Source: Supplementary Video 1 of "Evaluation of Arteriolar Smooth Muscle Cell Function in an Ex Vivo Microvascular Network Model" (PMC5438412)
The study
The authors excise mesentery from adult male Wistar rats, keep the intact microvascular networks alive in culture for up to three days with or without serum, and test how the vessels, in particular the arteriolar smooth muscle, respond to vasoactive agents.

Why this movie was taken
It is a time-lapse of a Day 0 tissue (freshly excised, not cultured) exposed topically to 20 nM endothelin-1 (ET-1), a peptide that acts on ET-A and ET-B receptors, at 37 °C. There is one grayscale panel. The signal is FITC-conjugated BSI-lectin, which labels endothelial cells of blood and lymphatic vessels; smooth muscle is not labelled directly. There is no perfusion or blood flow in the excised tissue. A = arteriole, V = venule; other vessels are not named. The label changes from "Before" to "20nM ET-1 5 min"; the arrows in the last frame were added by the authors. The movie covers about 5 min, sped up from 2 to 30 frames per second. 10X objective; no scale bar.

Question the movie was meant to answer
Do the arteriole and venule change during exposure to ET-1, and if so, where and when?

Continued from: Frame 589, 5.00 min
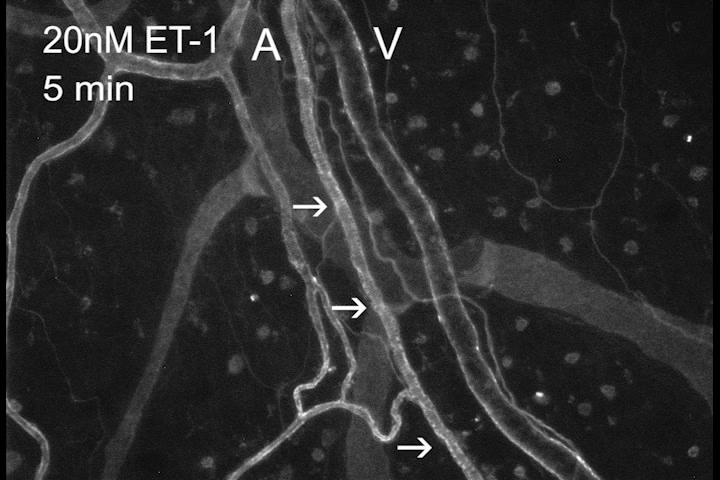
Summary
The mesenteric arteriole sets its diameter through circumferential smooth muscle, seen here only through the lectin-labelled endothelium it surrounds. Before ET-1 (0–0.31 min), the arteriole and venule held steady widths, with no visible vasomotion. At about 0.32 min the tissue briefly lost focus, probably as ET-1 was added; by 0.39 min both vessels were sharp and still open. The arteriole then constricted, plainly from about 0.7 min, along nearly its whole length, and the venule followed from about 0.7–0.9 min. The stretches just beyond the middle arrow and at the lowest arrow lagged, the latter narrowing mainly between 1.3 and 2.8 min. Most narrowing of both vessels was complete by about 2 min, and both stayed narrow without relaxing or cycling until 5.00 min: the arteriole by about a third, the venule by about a quarter. ET-1 probably acted through muscle receptors, calcium and myosin, none of which was imaged. With no flow or luminal pressure, the constriction needed no myogenic trigger, but the plateau cannot separate maintained force from failure to re-expand.

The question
Both vessels change. The arteriole is open at 0.00 and 0.27 min, a fifth to a third narrower over much of its length at 1.02 min, and about a third narrower at 2.53 and 5.00 min. It narrows at all three arrows, earliest at the upper and middle ones and latest at the lowest. The venule is unchanged until about 0.7 min, about a tenth narrower at 1.02 min, a fifth at 1.90 min and a quarter from 2.53 min on. It narrows most at the level of the upper arrow (nearly 30%) and least at its top and lower ends (about a tenth). The probable lymphatics keep their width through the same focus changes, so the narrowing is not an imaging effect. The authors' minute marks run slightly faster than the frame times and count from the moment the ET-1 label appears. The movie has no vehicle control and is one tissue, so cause rests on timing and selectivity.

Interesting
First, the arteriole constricted unevenly, with the stretch beyond the middle arrow and the segment at the lowest arrow lagging by up to a minute or more. Local differences in receptors, muscle coverage or peptide access could explain this. I am confident of the lag, not its cause. Calcium imaging, muscle actin and ET-A staining, and local ET-1 application would test it.

Second, the venule contracted later and proportionally less than the arteriole, starting in its lower stretch and reaching the level of the upper arrow some 15 seconds later. I am confident of the contraction and its order. It may use a different receptor: freshly isolated mouse mesenteric veins contract to an ET-B agonist while the arteries do not (PMC5222555), and rat mesenteric arteries contract through ET-A (PMC2879375). Selective ET-A and ET-B blockers would test this. The unnamed branching vessel beside the arteriole changed by only about a tenth or less, so it may have sparser muscle; actin staining would show it.

Third, lectin signal became brighter and patchier where the arteriole narrowed, while the probable lymphatics brightened much less. The endothelium probably folded inside the shortened muscle. The pattern is fairly clear, but focus and overlapping walls contribute. Confocal sections before ET-1, during exposure and after a vasodilator could show whether folds form and reverse.

